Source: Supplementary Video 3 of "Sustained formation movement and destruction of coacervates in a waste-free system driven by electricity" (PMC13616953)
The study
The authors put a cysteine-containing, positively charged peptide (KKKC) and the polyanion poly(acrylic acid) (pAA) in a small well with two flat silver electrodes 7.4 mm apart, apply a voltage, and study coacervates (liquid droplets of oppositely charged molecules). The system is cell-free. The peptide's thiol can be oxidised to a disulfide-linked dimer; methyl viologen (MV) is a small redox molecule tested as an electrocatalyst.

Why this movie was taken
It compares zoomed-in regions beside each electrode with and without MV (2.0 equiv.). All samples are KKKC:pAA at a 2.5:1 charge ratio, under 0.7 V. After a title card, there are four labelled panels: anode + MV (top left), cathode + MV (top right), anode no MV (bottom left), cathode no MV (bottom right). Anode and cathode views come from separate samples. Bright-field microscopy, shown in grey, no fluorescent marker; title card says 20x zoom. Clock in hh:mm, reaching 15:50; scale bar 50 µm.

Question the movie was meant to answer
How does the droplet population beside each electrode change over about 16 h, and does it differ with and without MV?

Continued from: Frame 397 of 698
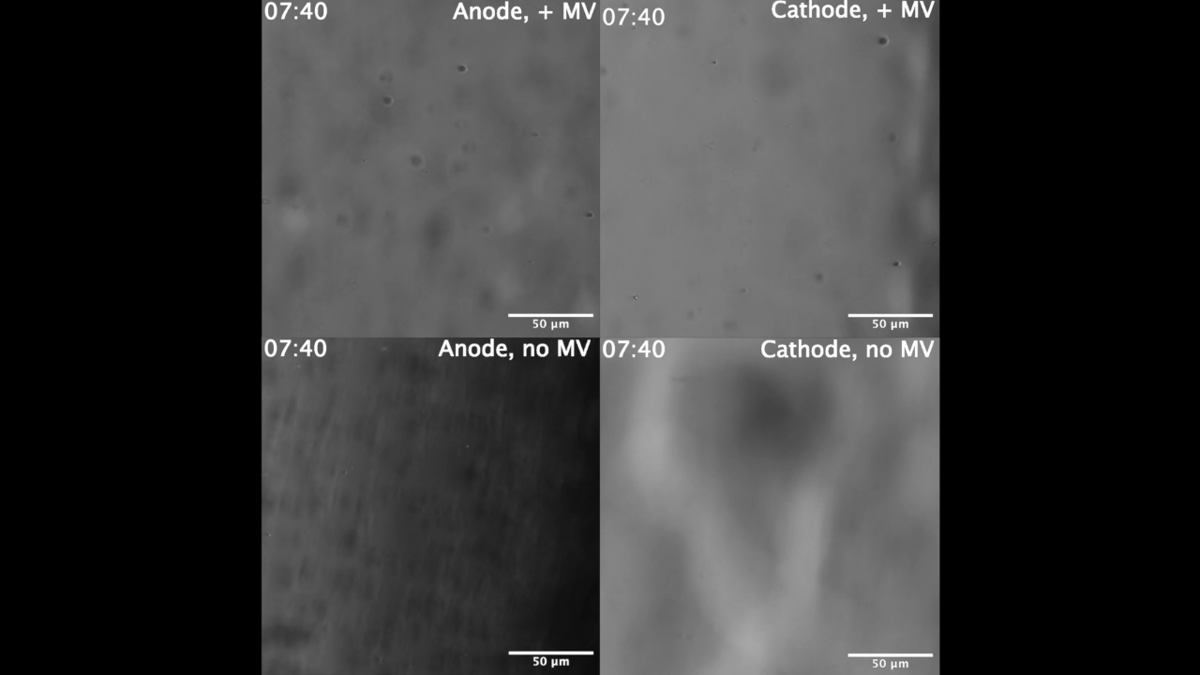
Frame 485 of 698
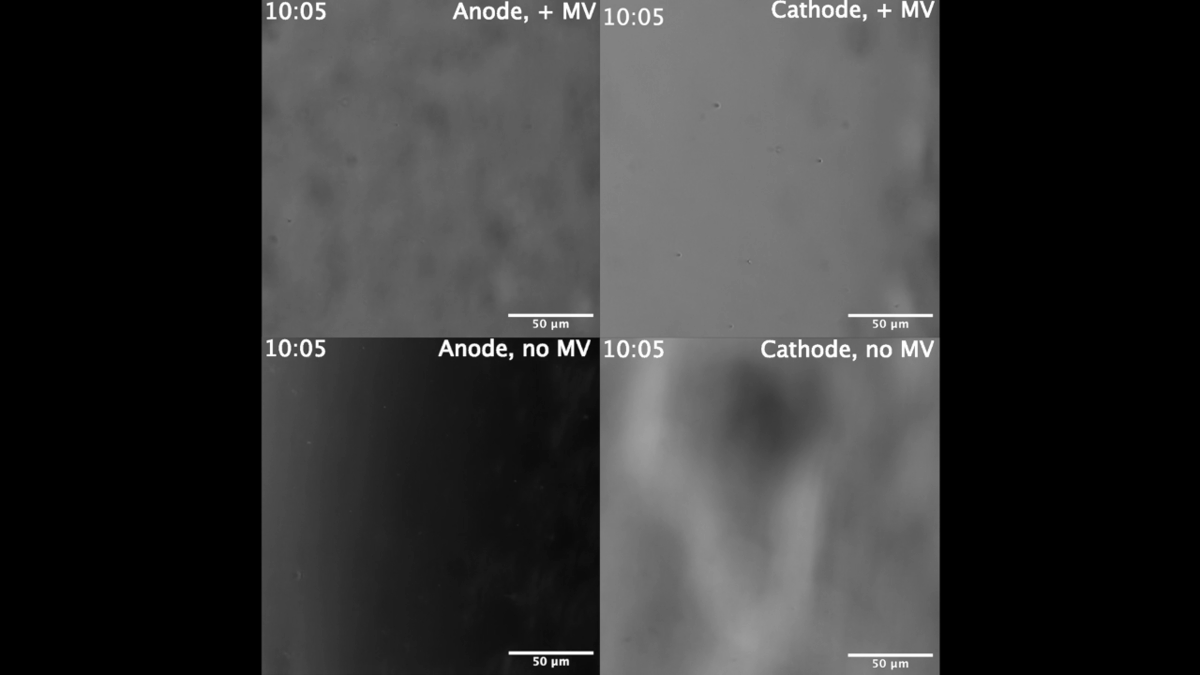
With MV, the anode side is now losing its droplets too, so the two electrode regions look increasingly alike. Beside that anode, scattered droplets a few µm across persist from 08:05 to 09:40, in different places each time, but by 10:05 only a few faint ones remain. Beside the MV cathode, the population stays sparse throughout, with a handful of tiny droplets at 10:05. A shared decline fits settling, fusion and loss from the focal plane better than opposite redox reactions, and it weakens my suggestion that anodic dimer sustains droplets there. One sparse view could still be a fluctuation.

Without MV, the anode side keeps only occasional specks, with no renewed condensation. Darkness spreads outward from the electrode side as the streaked background fades, perhaps because the electrode or focus shifted; silver corrosion or deposit is another possibility. The blurred pattern at the cathode without MV barely changes over these hours, so it is probably a fixed structure rather than mobile coacervate.

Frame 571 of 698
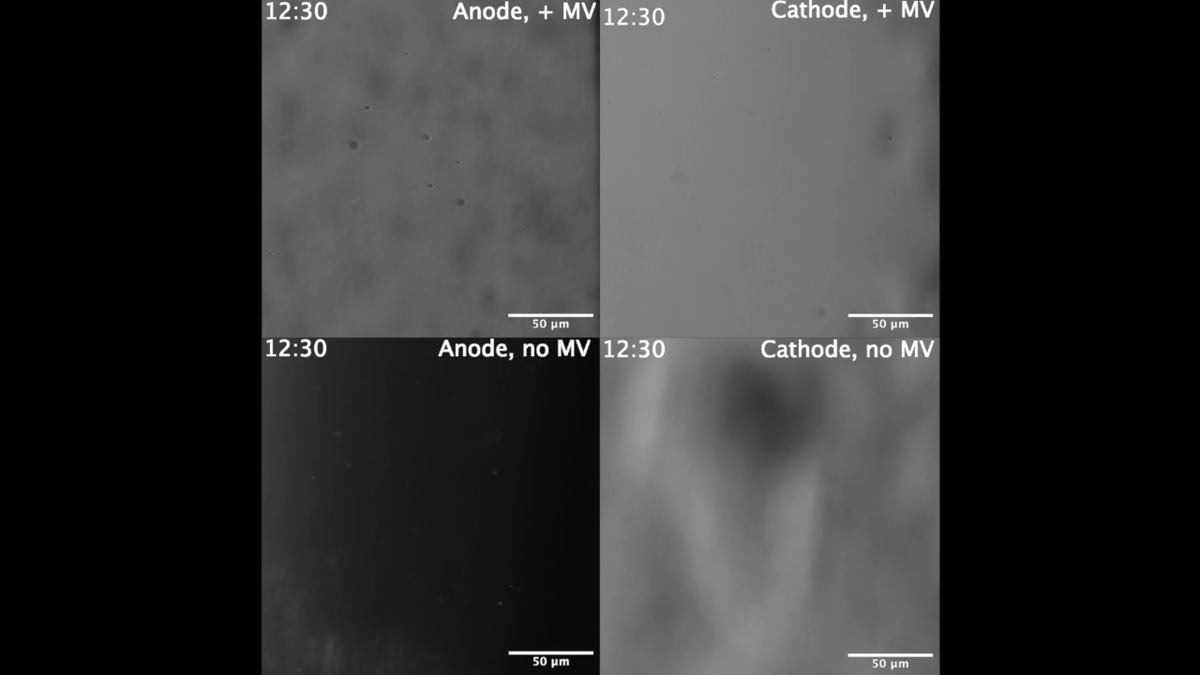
With MV, both electrode regions now hold a small, shifting droplet population at a lower level than a few hours ago. Beside the anode, several droplets at 10:30 give way to very few at 11:20, one stands out at 11:40, and by 12:30 about five are in view, the largest around 5 µm. Beside the cathode, several at 10:30 give way to almost none at 11:20–11:40, and only one or two small ones are visible at 12:30. Both sides rise and fall together at first, which fits shared supply by drift or convection. The small anode excess agrees with dimer favouring droplets there and disulfide reduction opposing them at the cathode, but so few droplets could equally have drifted in.

Without MV, the anode region keeps only scattered specks that change place between views, with no sustained condensation. It stays very dark, so faint droplets could be missed, and textured patches begin to enter at the edge of the view by 12:30. The cathode without MV keeps its blurred pattern, with no droplets that can be followed.

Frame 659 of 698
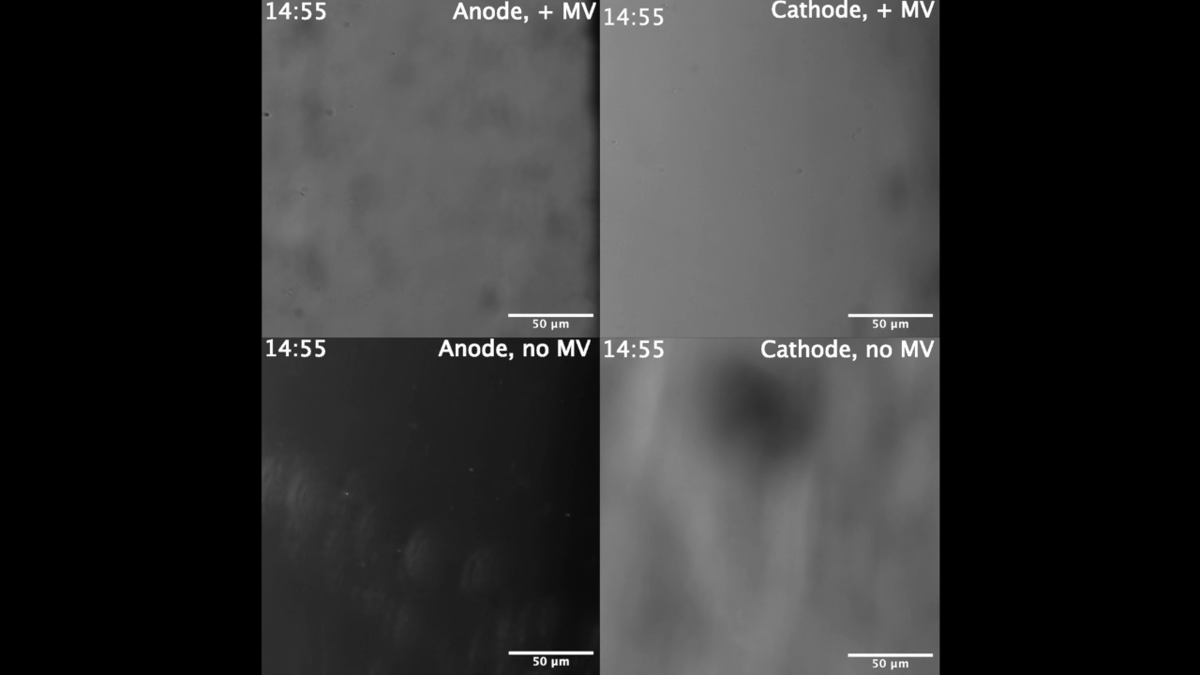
With MV, the droplet population beside each electrode stays small and keeps turning over. Of the five anode droplets at 12:30, none is still in place at 12:50. One appears near the electrode at 13:20, a few lie farther from it at 13:40–14:05, and only a few small ones remain at 14:55. Across these views the anode region typically holds about four sharp droplets and the cathode one or two, so a slight anode excess persists on average although a single view may not show it. Slow formation or protection by dimer would fit, and so would unequal supply by drift. The anode side also keeps soft dark patches that the open liquid by the cathode mostly lacks, possibly out-of-focus droplets or material on a surface.

Without MV, the anode region shows only scattered specks. Its textured patches move across the field together, by tens of µm since 13:40, suggesting a drifting surface, film or sample rather than new coacervate. The cathode without MV shows no droplets over its fixed pattern.

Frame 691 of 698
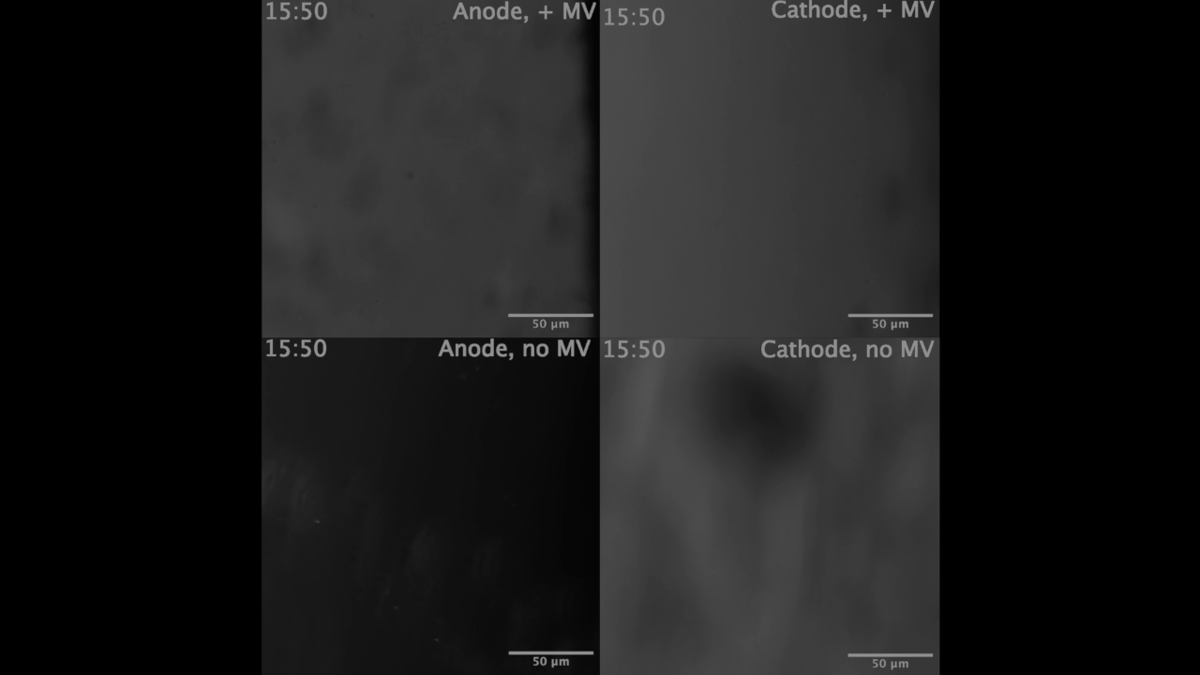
The droplet populations end sparse, with no new condensation or clearance in this last hour. With MV, single droplets still come and go beside the anode, including one about 5 µm across at 15:50, while the cathode shows only tiny ones up to 15:20 and almost none afterwards, although the closing fade hides faint droplets. The soft patches near the MV anode hold their positions as droplets change around them, so they are probably material on a surface, perhaps settled coacervate, rather than free droplets out of focus. A low count does not show that formation and loss are in balance; these could be remnants of a population that has mostly settled, fused or dissolved.

Without MV, the anode region keeps a few shifting specks, and its textured patches have nearly stopped drifting.

Over 16 h, droplets thin out in all four regions: at the two views labelled cathode first, by about 03:00 without MV and 03:45 with it, then at the anode without MV by about 06:05, and last and most gradually at the anode with MV. MV-assisted oxidation at the anode would fit the slow last decline, but settling, drift, focus and the uncertain labels leave it unproven.

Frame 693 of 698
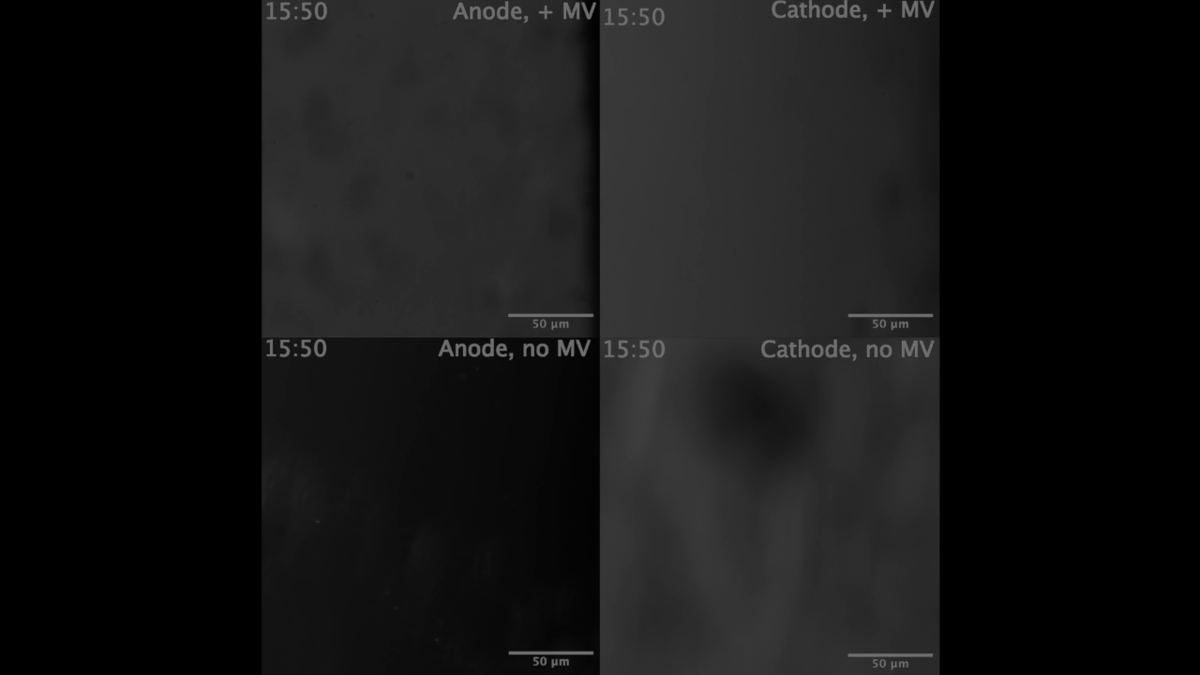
The coacervate system shows no further change here: the clock stays at 15:50 and the views only dim as the movie fades out. The same roughly 5 µm droplet beside the anode with MV is still in place, and the dimming of the other regions is not dissolution.

What remains of KKKC and pAA is now largely in solution, on surfaces or elsewhere in the well, and the images cannot say in which proportion. Telling these apart would need a measure of the thiol and disulfide forms near each electrode, and a sample kept without voltage.

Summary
KKKC and pAA form coacervates when lysine charges pair with carboxylates. The disulfide dimer should bridge pAA more strongly than the thiol monomer, so oxidation at the anode should favour droplets and reduction at the cathode should oppose them, with MV perhaps carrying electrons.

The first views (00:00) show no clear droplets, probably because of focus. By 00:05–00:10 droplets lie beside both electrodes, with and without MV. Both MV regions stay crowded until about 03:35, with passing dips at the cathode. The MV cathode then empties within ten minutes and afterwards only partly refills, while the MV anode keeps 70–100 droplets per view until 04:45 and thins gradually to a few by 10:05. Without MV, the anode population falls from about 04:00 and is nearly gone by 06:05; the cathode shows dense droplets at 00:05, moving ones at 01:40–02:35 and almost none after 03:00. Redox chemistry was not measured, so settling, fusion and drift remain alternatives.

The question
The movie answers this partly. As labelled, droplets last longest beside the anode with MV: at 04:25 it is still full while the MV cathode is nearly empty (frame 280), and few remain at the MV-free anode by 06:05 (call it frame 343). A slight anode excess with MV persists to the end, about four droplets against one or two. This fits MV helping to keep droplets at the anode. The study's Supplementary Video 4 supports such a role, since droplets reappear beside a depleted anode after MV is added but hardly after water. There is no sign that MV speeds cathode loss: the MV-free cathode view empties no later, although a hazy pattern obscures it, and a separate MV-free cathode sample in Supplementary Video 2 still holds droplets past 05:00.

One problem limits every electrode comparison. Supplementary Video 2 shows the same two MV recordings at the same clock times with anode and cathode exchanged, so one movie must be mislabelled, and the images cannot say which. Each condition is also one field, without a voltage-free control.

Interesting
First, droplets beside the MV electrodes disappear and return between views, as at the cathode around 02:50–03:25 and 06:15. In Supplementary Video 1, droplets of this mixture move toward the cathode at about 10 µm per second, as expected if excess peptide makes them positive, which is fast enough to replace a whole view between images. Confidence in turnover is high, in electrophoresis as its cause moderate. Tracking at video rate with voltage on, off and reversed would test it, and would also settle which electrode is which.

Second, soft patches beside the MV anode keep nearly fixed positions late (about 14:10–15:50) while droplets around them change. They could be coacervate wetting a surface, or an electrode deposit. Confidence that they are attached is moderate; their identity is unknown. Labelled peptide and pAA, focal stacks and photobleaching recovery would test this.

Third, the MV-free anode region darkens from about 06:00. Silver could corrode, form a deposit or bind thiols, removing peptide from coacervation. The degassed MV sample in Supplementary Video 5 also darkens beside its anode, so this is not specific to samples without MV. Confidence is low, since electrode or focus shift could look the same. Inert electrodes, dissolved-silver measurements and surface analysis would test it.

